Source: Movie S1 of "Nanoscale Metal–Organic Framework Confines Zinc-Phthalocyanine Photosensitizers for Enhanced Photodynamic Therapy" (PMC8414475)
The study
The authors load a poorly soluble light-activated drug, the zinc-phthalocyanine ZnP, into the pores of hafnium-based nanoparticles (Hf-QC) to make ZnP@Hf-QC. They test what it does, with and without light, in mouse colon cancer cells (CT26) and in mouse tumours. Where light is given in the cell experiments, it is 100 mW/cm2 for 10 min (60 J/cm2 in total).

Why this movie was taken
It is part of the live-cell imaging of CT26 cells on an IncuCyte S3. Both movie files carry the same caption, live imaging of cells treated by ZnP@Hf-QC mediated therapy. No treatment is printed in the frames, so it is unsure whether this file shows cells given particles plus light or a comparison condition. Single panel, greyscale transmitted-light view with no fluorescent marker. The printed clock runs from 2 h 2 min to 46 h 2 min, about 2 h between distinct frames; what its zero refers to is not stated. Field 1.75 x 1.29 mm; scale bar 400 µm.

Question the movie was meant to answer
How do the number, shape and behaviour of the cells change, if at all, over about two days under the filmed condition?

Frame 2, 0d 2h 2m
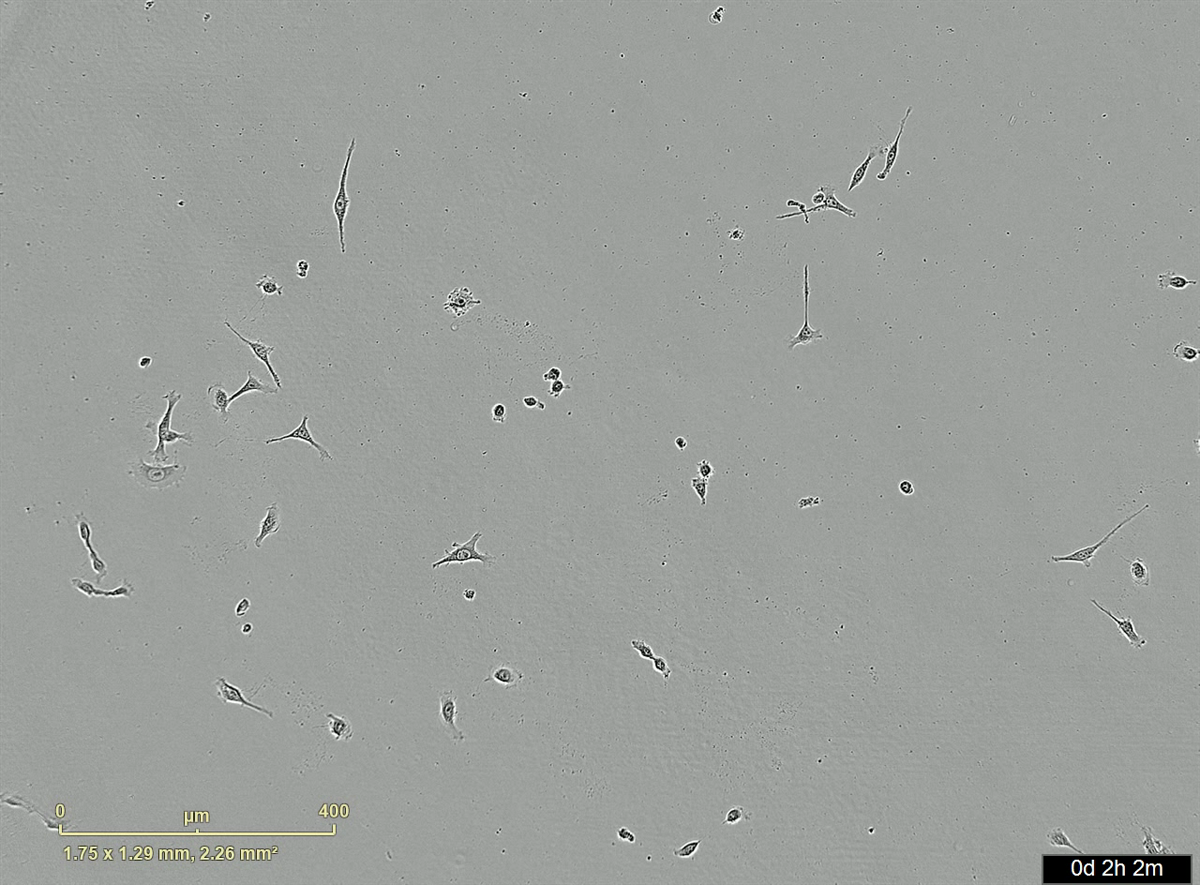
These are CT26 mouse colon carcinoma cells, which grip the dish through integrin adhesions and use actin to spread, extend protrusions and crawl. Healthy CT26 cultures typically divide about once a day, so two days should allow roughly two doublings. The particles are meant to carry ZnP into the cells. When illuminated, this phthalocyanine passes energy to oxygen, and the resulting singlet oxygen oxidises lipids and proteins close to where it forms. Enough damage makes cells retract, bleb and die; without light, ZnP should be much less toxic. The movie tests whether the cells keep growing or are lost, though which treatment they received is not shown.

At 2 h the population is sparse and mixed, with only about fifty cells and cell-sized bodies across 2.26 mm². Many are well attached: spindle-shaped or three-pointed, with long thin processes and visible nuclei, so their adhesions and cytoskeleton are working. Division is probably already under way, because two neighbouring cells near the left edge have each given way to a joined pair since the clock's zero. Others are small, compact and dark-edged; they could be dying, poorly attached or, in a few cases, mitotic. One cell has a ragged, beaded rim around a clear central nucleus, so the beads may be stubby protrusions and not fragmentation. Granular patches and faint fibres on bare substrate are probably residue from cells that retracted or moved away, although particle aggregates could contribute.

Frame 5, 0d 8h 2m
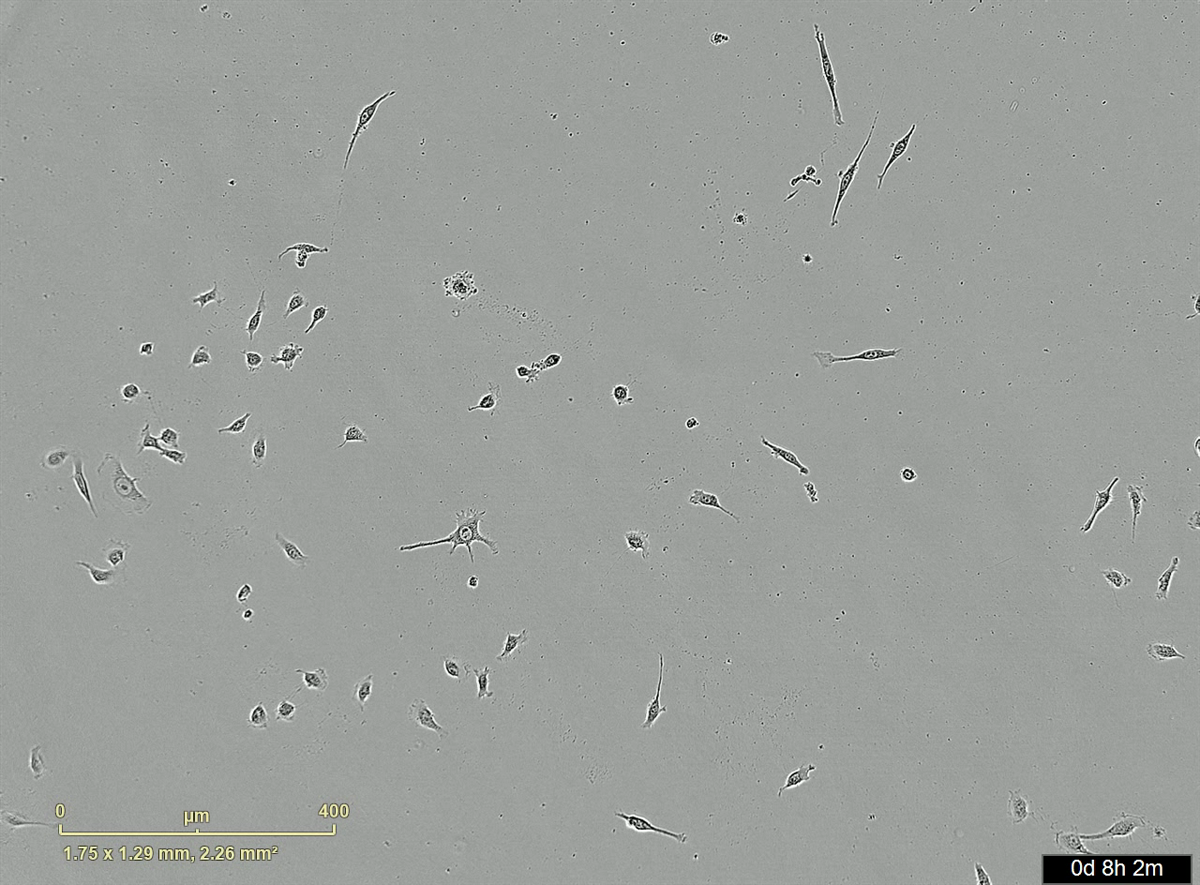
The CT26 population is growing: most attached cells are alive, crawling and dividing. Cells and cell-sized bodies rise from about fifty to about seventy. In the lower-left region, four spread cells become eight small ones. Most round up by 4 h, two already as tight doublets, then separate and respread by 8 h. Such rounding reflects adhesion disassembly and cortical actomyosin tension before cytokinesis, and here it reverses, unlike lethal retraction. The close timing among neighbours may mean they are recent relatives still in step.

Motility is intact too. The cell with one very long tail pulls it in by 6 h, then repolarises behind a fan-shaped lamellipodium by 8 h. A compact cell near the centre spreads into a spindle, so some compact cells I thought might be dying were viable.

The beaded cell stays in place but keeps reshaping its rim around a visible nucleus, so it is probably alive although it neither crawls nor divides. Several small dark bodies barely change, which fits death before filming. Widespread early killing is therefore unlikely here; an untreated, dark or light-only control would fit, but delayed damage remains possible.

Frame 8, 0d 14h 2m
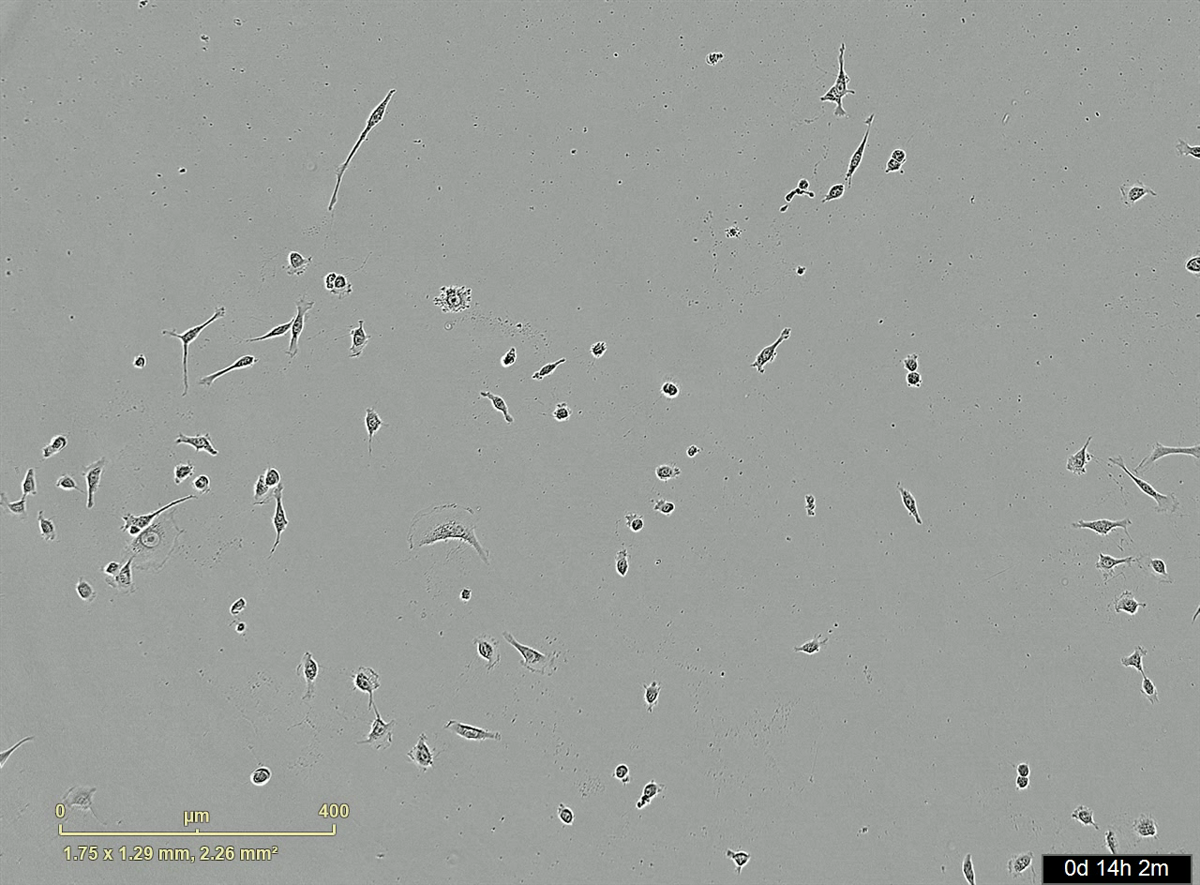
The CT26 population keeps proliferating, with cells and cell-sized bodies rising from about seventy to roughly ninety-five, although migration across the field's edges contributes. Three neighbouring spindle cells near the top right appear to divide in turn, forming tight doublets at about 10, 12 and 14 h. The first two doublets separate and daughters respread, so these cells can rebuild adhesions after cytokinesis. Other new doublets show that division is widespread.

The large many-armed cell near the centre behaves differently. It withdraws all its processes and becomes a large sphere by 10 h, starts respreading by 12 h, and by 14 h is a single broad crescent with a wide lamellipodium. No daughter is evident, so it may have left mitosis without dividing and become tetraploid, or simply detached and re-adhered; its nuclei cannot settle this.

A long-compact cell right of centre also appears to elongate, while the beaded cell keeps its nucleus and ragged rim without moving off or dividing. No wave of delayed death has appeared, strengthening the case for a non-lethal condition.

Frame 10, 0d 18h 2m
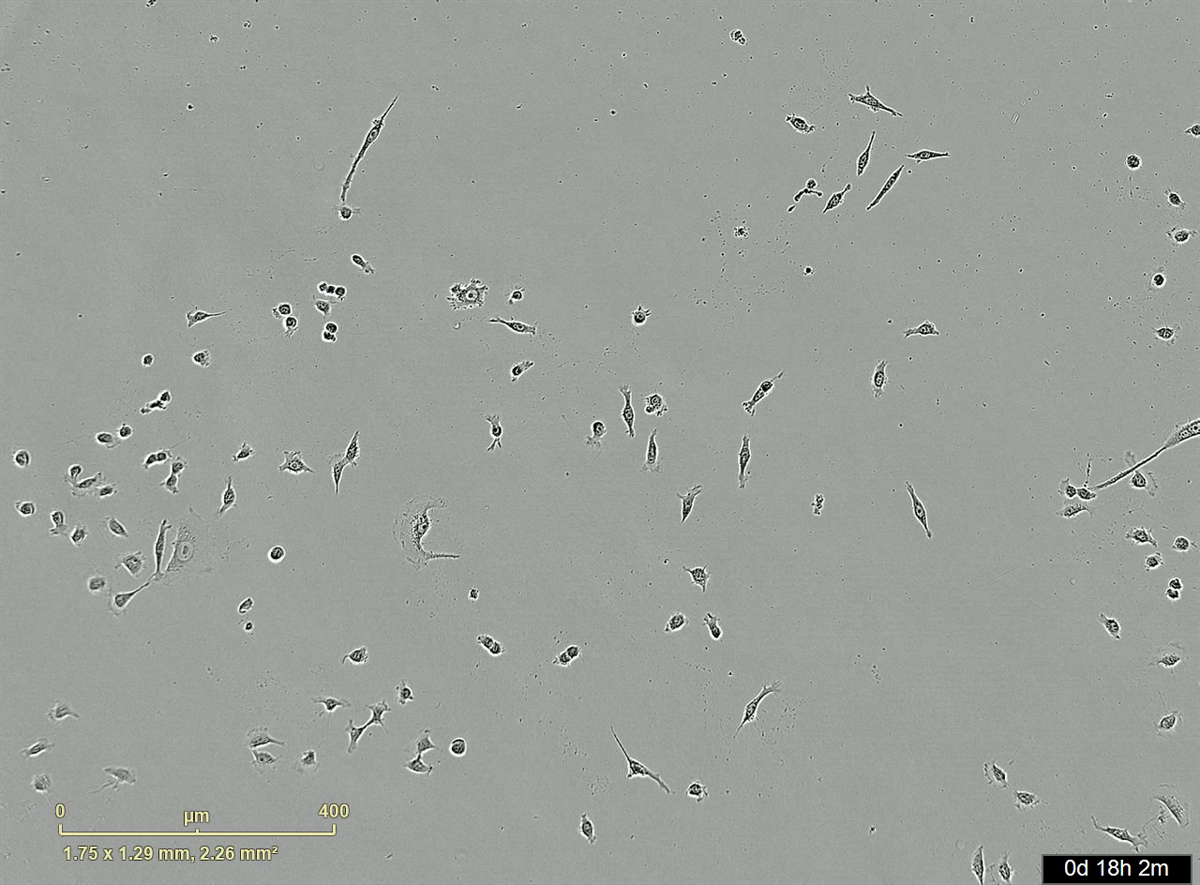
Division continues to drive the CT26 culture upward, from roughly ninety-five to about 120 cells and cell-sized bodies. That is more than a doubling since 2 h, so my once-a-day estimate looks slow, though migration into the field may inflate growth.

The last top-right doublet resolves into two spindles, overlapping at 16 h and apart by 18 h; the pair right of centre also separates and respreads. Among the upper-left spindles, the three-pointed cell and its neighbours give way to small compact pairs, probably their daughters. Near the right edge a spread cell becomes a sphere by 18 h, leaving a granular footprint. Retracting cells therefore do shed such residue; this one is probably entering mitosis, but has not yet divided.

The giant cell shrinks its spread area at 16 h, then extends a new lamellipodium and a long tail, still undivided: it repolarises normally. The beaded cell has spread somewhat wider around its nucleus, with a dark rounded mass beside it, so it is still remodelling its edge. There is still no wave of death.

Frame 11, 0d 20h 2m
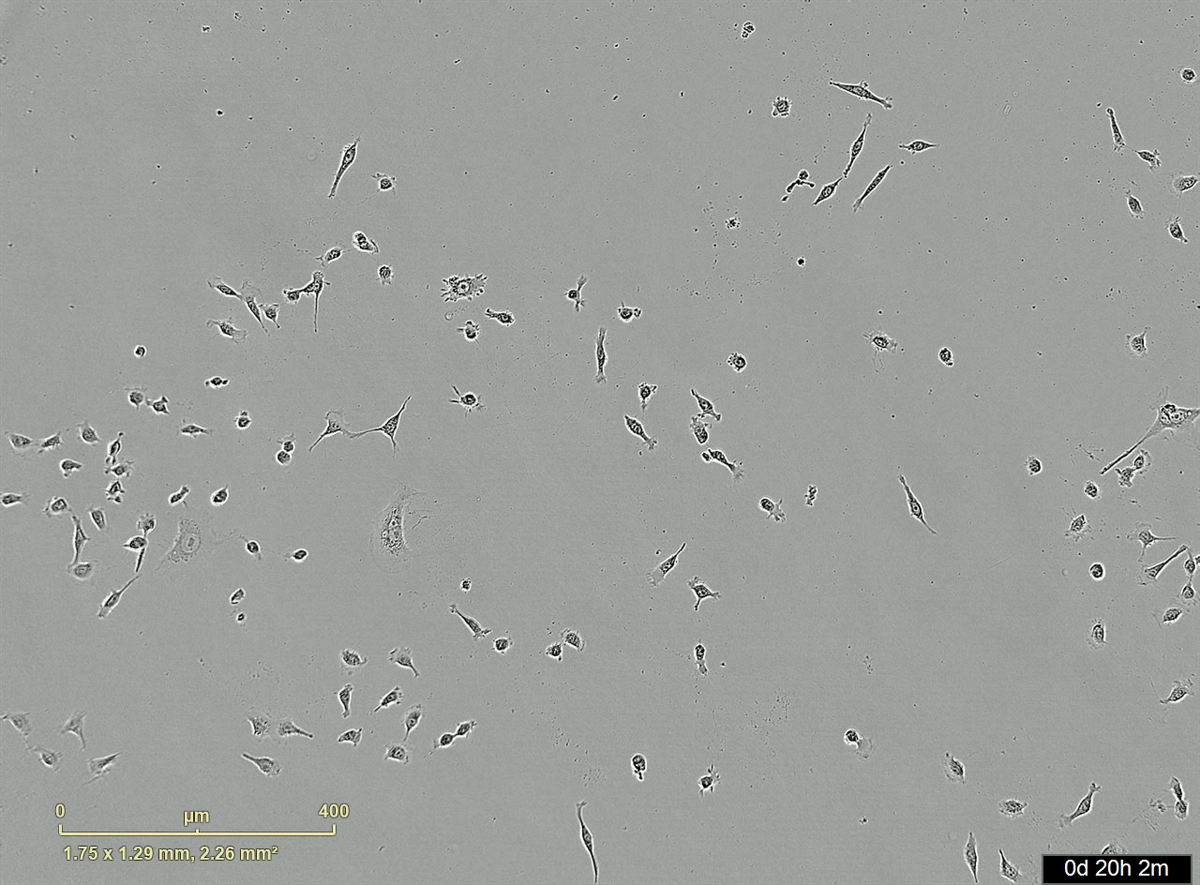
The CT26 cells are completing divisions and respreading within one two-hour step, so adhesion rebuilding after cytokinesis is quick. The compact pairs among the upper-left cells give way to several spindles with long processes. Two tight doublets below the giant cell separate, and one presumed daughter is already elongated. The right-edge sphere is replaced by what are probably two respread daughters. Cells and cell-sized bodies now number about 130.

Migration also continues: two spindles left of centre end up farther apart, joined by a thin process that could be a contact or a stretched remnant of division. The giant cell withdraws its tail, leaving fine, probable retraction fibres, and flattens again without dividing. One lower-centre spindle leaves only its granular footprint; it crawled away or detached.

The beaded cell shows a clear nucleus and its fringe of stubby projections has changed again, so it remains alive without dividing. Widespread killing is still not evident.

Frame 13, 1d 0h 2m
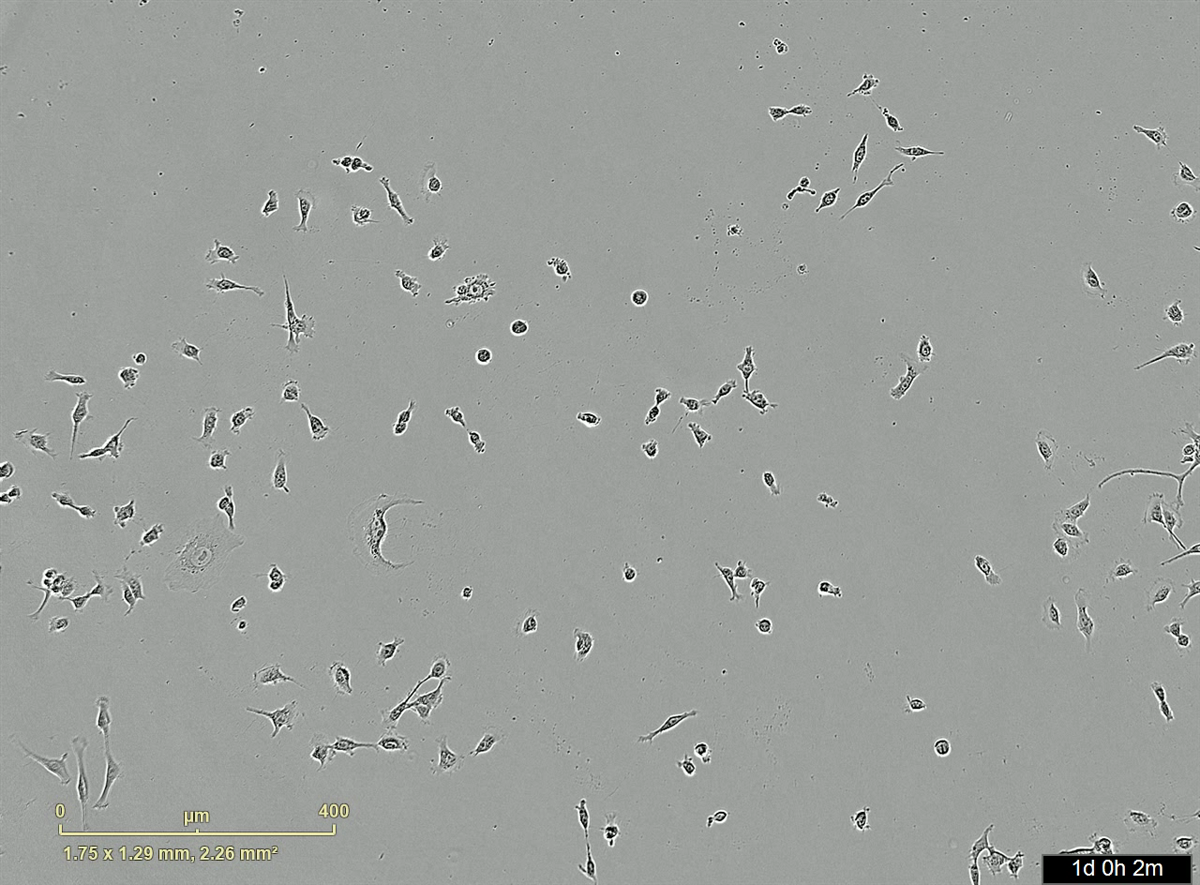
The CT26 population is still cycling, with cells and cell-sized bodies rising from about 130 to roughly 150, though edge traffic contributes and touching cells blur the count. In the top-right group, one spindle becomes a tight doublet at 22 h, and by 24 h there are two separate, elongating cells. Right of centre, several doublets at 22 h give way to respread cells. Just above centre, two neighbouring spindles round into smooth spheres between 22 and 24 h, probably entering mitosis together; that smooth outline argues against blebbing death.

The giant cell thins into a crescent with a leading lamellipodium, a concave rear and two trailing horns. It probably migrates by retracting its middle while its flanks stay attached. It seems to contain several nucleus-like bodies, so it may be multinucleate, consistent with the failed division I suggested.

Lower-left cells lengthen, and others above the lower edge touch in chains, perhaps forming early adhesions. A few small dark bodies stay unchanged and may be dead, but no killing wave appears a day into the clock.

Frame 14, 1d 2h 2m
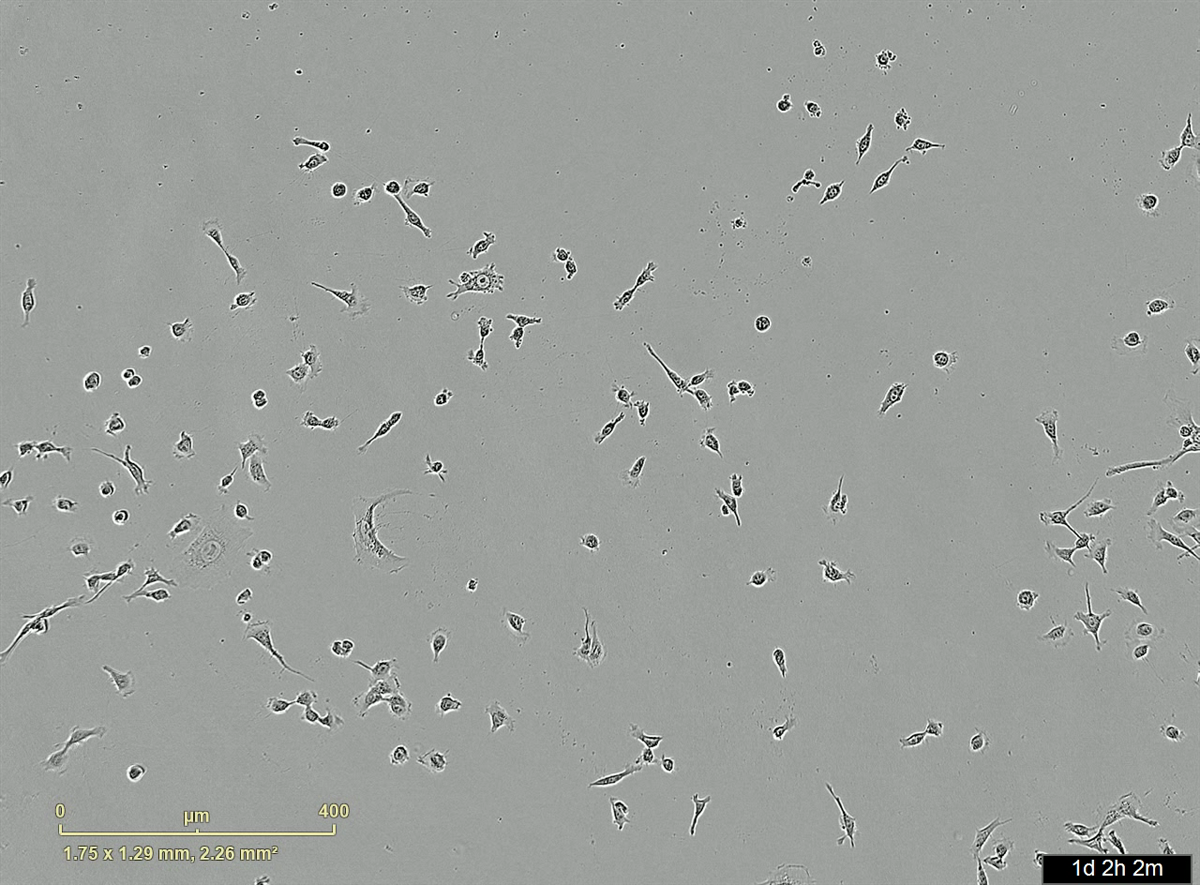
CT26 cells are completing mitosis, which confirms that the rounding above centre was division and not death. The two smooth spheres have each been replaced by a touching pair of elongating cells, and a third sphere nearby by two adjoining spindles. Within two hours, then, these cells have apparently cleaved and their daughters have begun rebuilding adhesions. New tight doublets on the left and fresh spheres elsewhere show other cells following, although two hours adds too little to the overall count to measure growth reliably.

The giant cell remains undivided. Its front lamella narrows and its body thickens toward the lower end, with little net advance. Fine strands in its concave rear are probably retraction fibres, so its trailing adhesions are releasing slowly. A second very large, flat cell to its left has barely moved or changed shape; it may be polyploid or senescent, but appears intact.

At the lower left, cells stretch into long overlapping chains. Widespread blebbing or detachment is still absent.

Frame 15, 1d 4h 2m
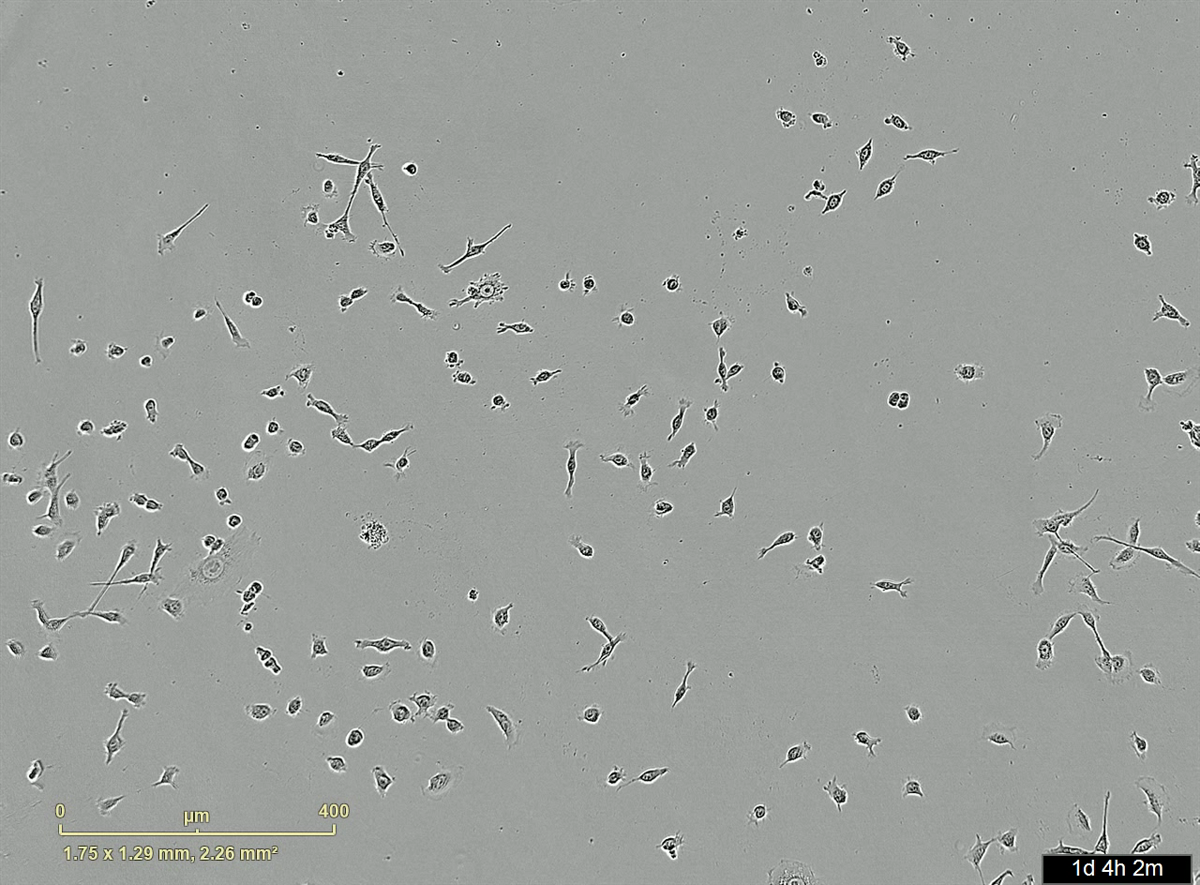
The giant CT26 cell is apparently dying, the clearest single death so far. Within two hours its crescent has collapsed into a compact, ragged cluster of granules and beads, with footprint debris left around it. When it rounded at 10 h it was a smooth sphere; this broken outline suggests apoptotic blebbing and fragmentation, in which caspases drive actomyosin contraction and dismantle adhesions. In drug-treated cancer cells, those that leave mitosis without dividing may later die, become senescent or keep cycling (PMC6274067), so delayed death would fit here, but late treatment damage is also possible. The narrowing lamella and rear strands I read as slow migration at 26 h may have been early retraction.

The loss is isolated. The other large flat cell stays spread, and neighbours keep cycling: right of centre, a spindle is replaced by a tight doublet, probably its daughters. The pair above centre has apparently separated into two compact cells, while several upper-left cells stretch into long, crossing spindles. Growth still outweighs death.

